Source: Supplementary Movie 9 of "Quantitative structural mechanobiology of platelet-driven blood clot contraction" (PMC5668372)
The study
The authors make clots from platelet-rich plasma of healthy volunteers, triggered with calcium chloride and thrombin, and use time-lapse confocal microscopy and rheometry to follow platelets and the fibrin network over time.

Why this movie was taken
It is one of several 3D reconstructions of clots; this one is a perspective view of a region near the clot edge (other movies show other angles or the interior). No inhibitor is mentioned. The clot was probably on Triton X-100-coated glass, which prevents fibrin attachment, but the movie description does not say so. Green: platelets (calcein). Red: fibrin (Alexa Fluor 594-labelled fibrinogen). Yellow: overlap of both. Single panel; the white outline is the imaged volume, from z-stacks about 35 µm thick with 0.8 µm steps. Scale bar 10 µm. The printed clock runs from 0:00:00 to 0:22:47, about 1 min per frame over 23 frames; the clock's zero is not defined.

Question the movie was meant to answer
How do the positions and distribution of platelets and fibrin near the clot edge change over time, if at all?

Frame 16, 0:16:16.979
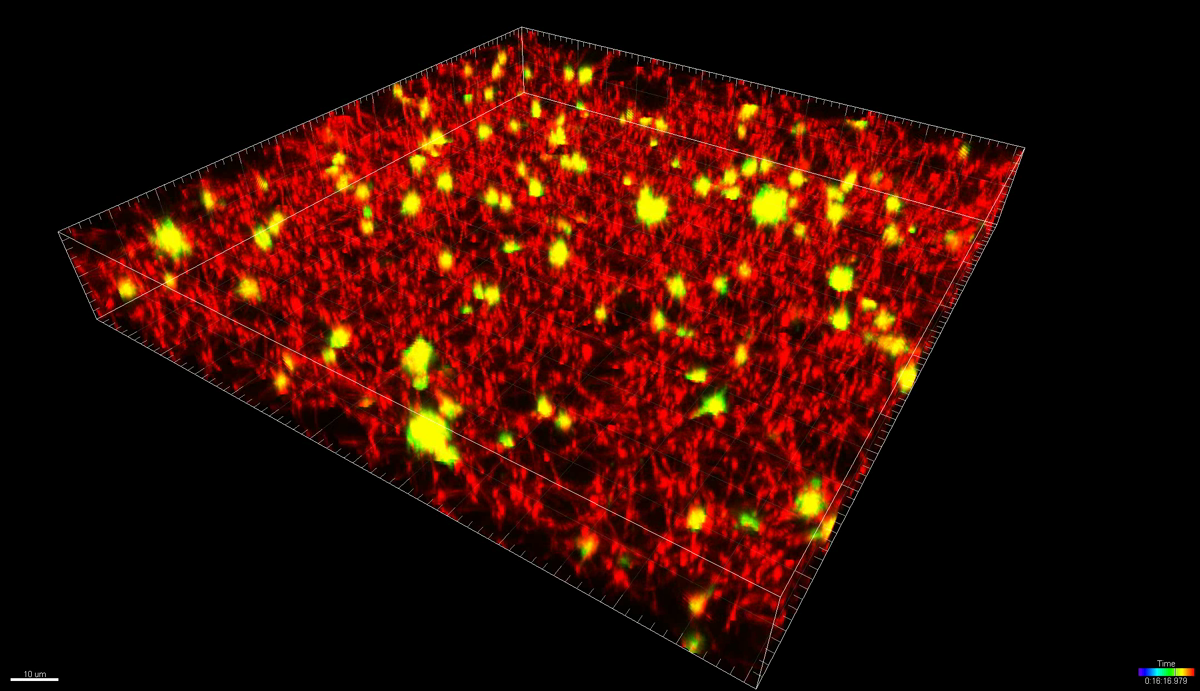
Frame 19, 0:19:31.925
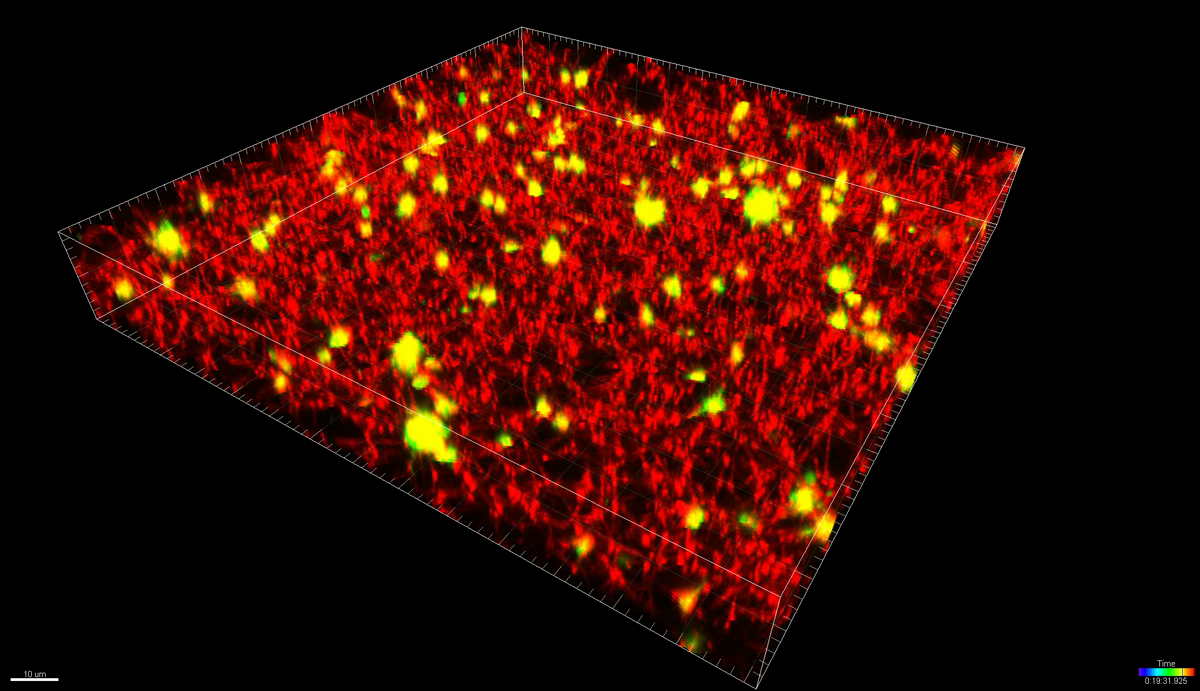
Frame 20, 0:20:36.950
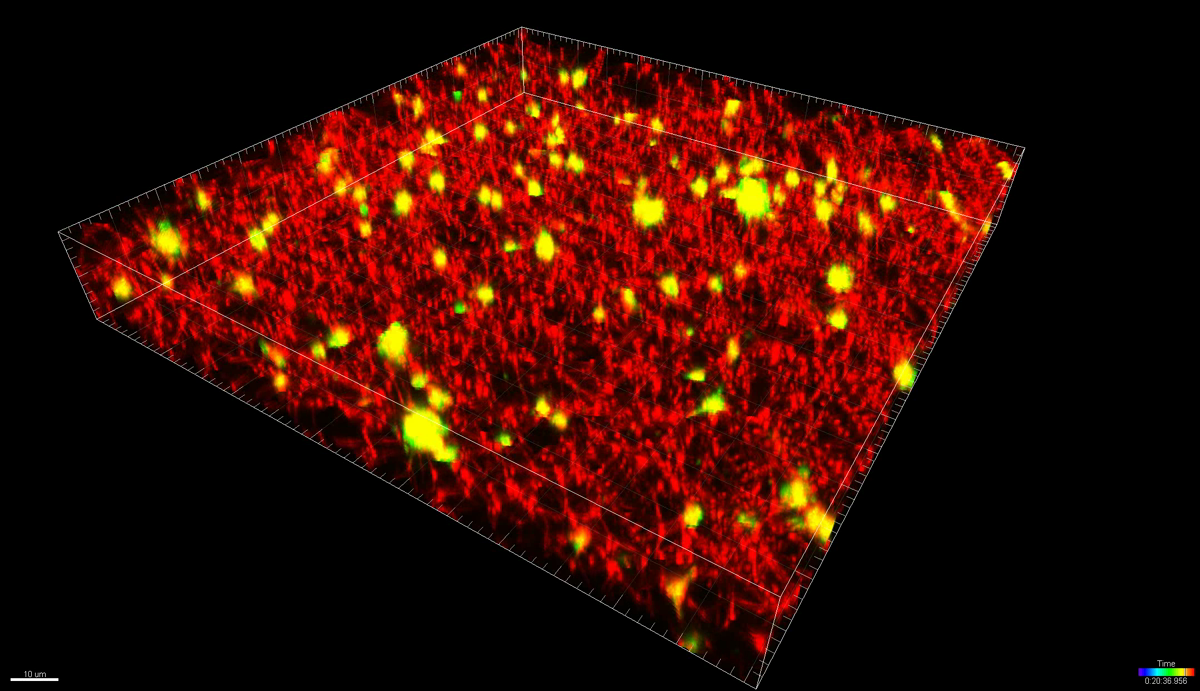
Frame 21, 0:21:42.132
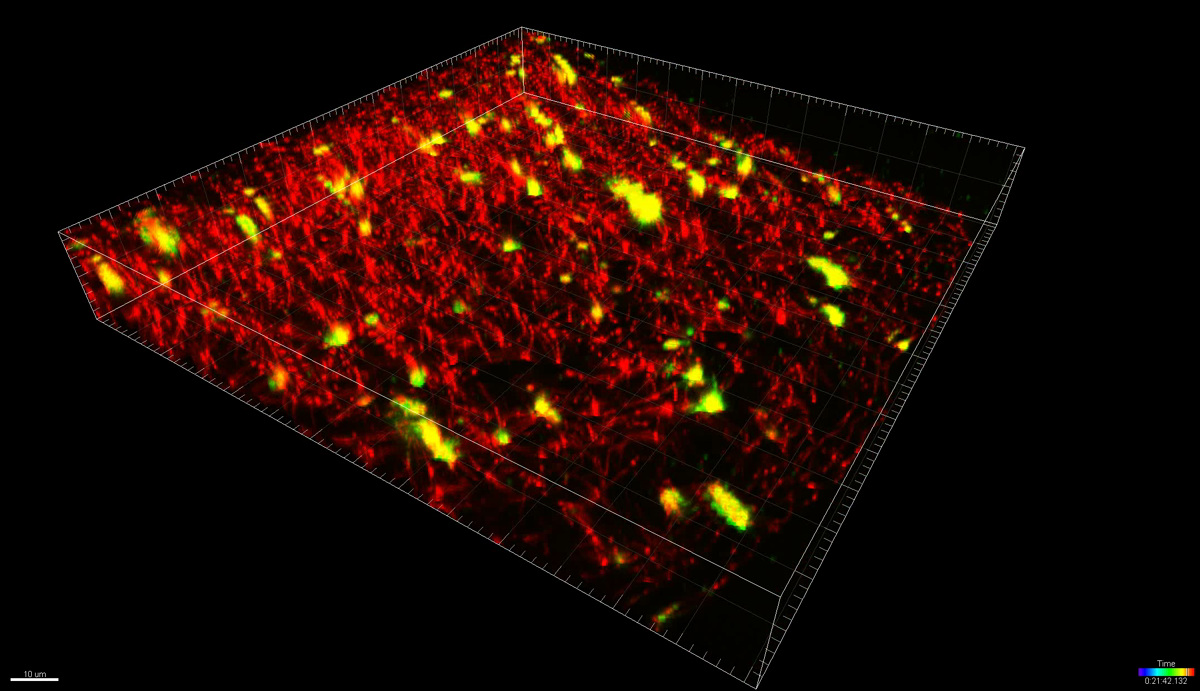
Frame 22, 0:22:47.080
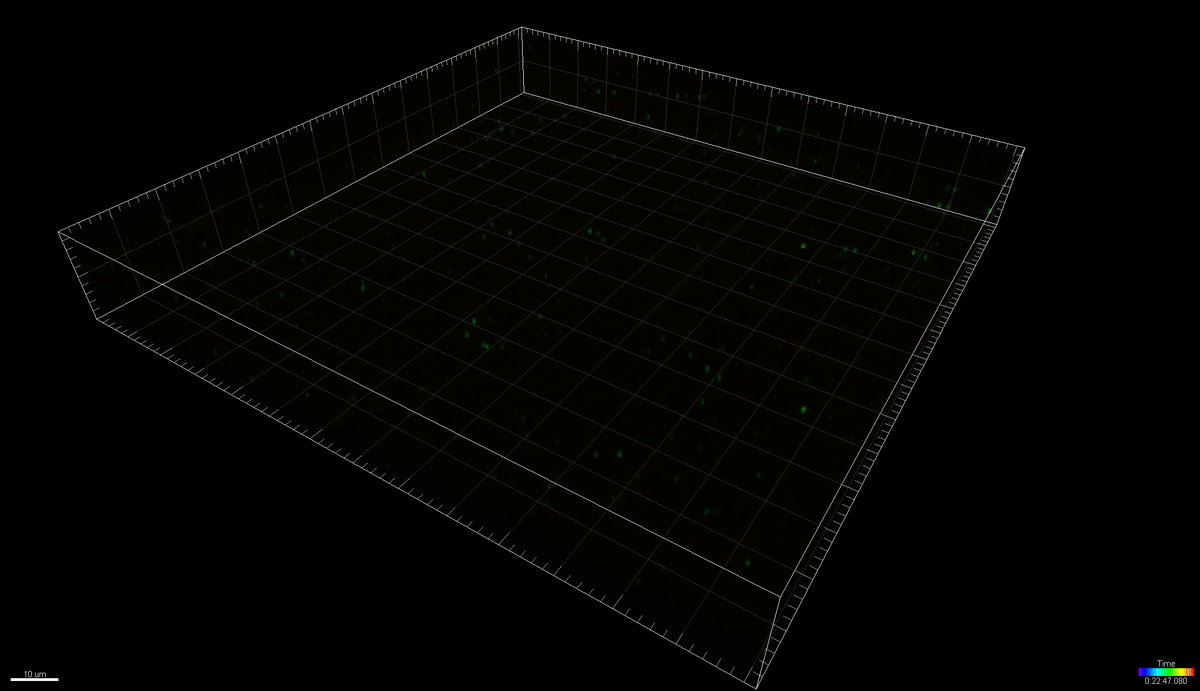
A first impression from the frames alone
The clot edge crosses the field within about one stack, after 20 minutes of micrometre-scale creep. Frames: at frame 20 mesh fills the field. At frame 21 a slanted wedge remains, with aggregates drawn into tilted streaks and one platelet repeated as a row of spots. At frame 22 mesh and aggregates are gone. Inference: tension probably built up against an attachment that then failed, so the retraction looks like release and recoil rather than steady contraction. The repeated spots make the z-stack a crude velocity recorder. Force and detachment were not seen directly.

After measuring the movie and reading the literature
Clot creeps, then sweeps away within a minute
In one contracting blood clot, the upper part crept faster and faster for ten minutes while its lowest layer moved far less, and the clot then swept out of the microscope's view in about one minute, possibly because its hold on the glass had given way.

Platelets shrink a clot by pulling fibrin inward. If the clot also sticks to a surface, that pull must build tension or break the bond. The first reader saw this clot leave the field in one stack and guessed at failure of an attachment. The departure is real but was seen in 1 of 2 independent clots, and its cause is untested: there is no force reading, inhibitor movie or handling log.

Mesh fills the volume through frame 20, about half is gone in frame 21, and none is left in frame 22. Movies 7 and 8 show the same clot from above and the side and agree. Frame 21 is a straight wedge with sheared aggregates, and streaks are already in the top right of frame 20. One platelet appears as a row of discs about 2 µm apart. The simplest reading is an upward scan of a moving gel, giving nearly 1 µm/s for the platelet and about 2 µm/s for the edge, if 26 slices fill 65 s. A red-mesh periodicity test gave no support either way.

A stage jump does not fit: 4 low platelets moved 2-3 px while 1 near the edge apparently moved 44 px; 3 of 8 matches were unusable.

The new evidence is in the quiet phase. Creep was nearly nil at frames 7-10, then rose about 30-fold, leftward, up to the event. The top moved several times faster than the bottom; 21 platelet tracks and planted shifts agree. The lowest layer was therefore slowed, though not fixed, while gel was drawn over it. Rising creep and sudden departure are what gradual bond failure would give. Against this, creep had little left-right gradient before frame 16, the upper gel also sank, and almost no residue was left.

In the second clot the edge peels off the floor at about 0.2 µm/s. It too accelerated first, then slowed, without a sweep, so acceleration does not by itself predict release.

The nearest paper I opened is the source itself. It reports edge passage, a speed burst near 20 min and a maximum of 0.23 µm/s, explained by speed rising toward the edge. It does not describe the slow lower layer, the accelerating creep or the emptied field. Since its glass was treated to prevent attachment, any residual grip matters for reading edge speeds as free contraction.

I put self-driven release at about 55%, a disturbance at 20%, free retraction at 20% and a stage move at 5%. Fast slice-timed imaging with blebbistatin and graded adhesion would decide.

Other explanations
1. Stage or dish move, focus jump: about 5%. Against: 4 low platelets moved 2-3 px while 1 near the edge apparently moved 44 px, and top-right streaks in frame 20 have no counterpart at left. Rests mainly on that one right-hand match plus the streaks.
2. Fluid disturbance, drying, bubble, or a bump that peeled the clot: about 20%. For: 30 µl drop, single event, clean floor, no log. Against: ten minutes of smooth acceleration in the same direction.
3. Ordinary free retraction with the fast edge passing, as the paper argues: about 20%. For: paper's edge speeds reach 0.23 µm/s with a burst at 20-28 min; the second clot shows acceleration without a sweep. Against: it does not predict a slow lower layer or a jump from about 0.01 to about 1-2 µm/s.
4. Real tilted edge rather than smear: about 15% as a reading of the wedge alone. True shear exists before the event and may contribute, but would have to stretch one platelet into a row of discs.
5. Rendering, bleaching or splice: rejected; three views agree and mesh signal rises until frame 20.

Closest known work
PMC5668372 (opened, source paper) is nearest: edge passage, an edge speed burst near 20 min and maximum 0.23 µm/s, explained as steady radial contraction. Left as new: height-dependent accelerating creep before the event and a departure several times faster, in 1 clot. PMC10449797 (opened, keyword passages only): same group's model and Triton-glass clots; edge platelets have higher radial velocity; nothing on surface failure in those passages. Not opened, abstracts only: PMC6018151 (isolated actomyosin sheets contract from the boundary inward) and PMC5067607 (attachment steers active gel contraction); PMC11349534 (thrombus adhesion strength on devices, detachment not self-driven). Fast contraction of tethered collagen gels after release is established knowledge; I did not find or open a paper on it.

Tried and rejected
Autocorrelation of the red mesh for slice-period repeats: peaks similar in frames 20 and 21, so it did not support the smear reading. Correlation of frames 20-21 in the lowest strip: outliers of +22 and +12 px, quality 0.36 at the far right, discarded for spot matching, of which 3 of 8 matches were unusable. Top-band values for frames 19-20 at the right discarded because the field already streaks. Creep in frames 1-6 may be settling or focus and is not used. Two of 23 tracks were the scale bar and clock. Wedge slope mixes depths, so edge speed is approximate. Stage move, bleaching and splice tested and disfavoured. First correlation script failed and was rerun.

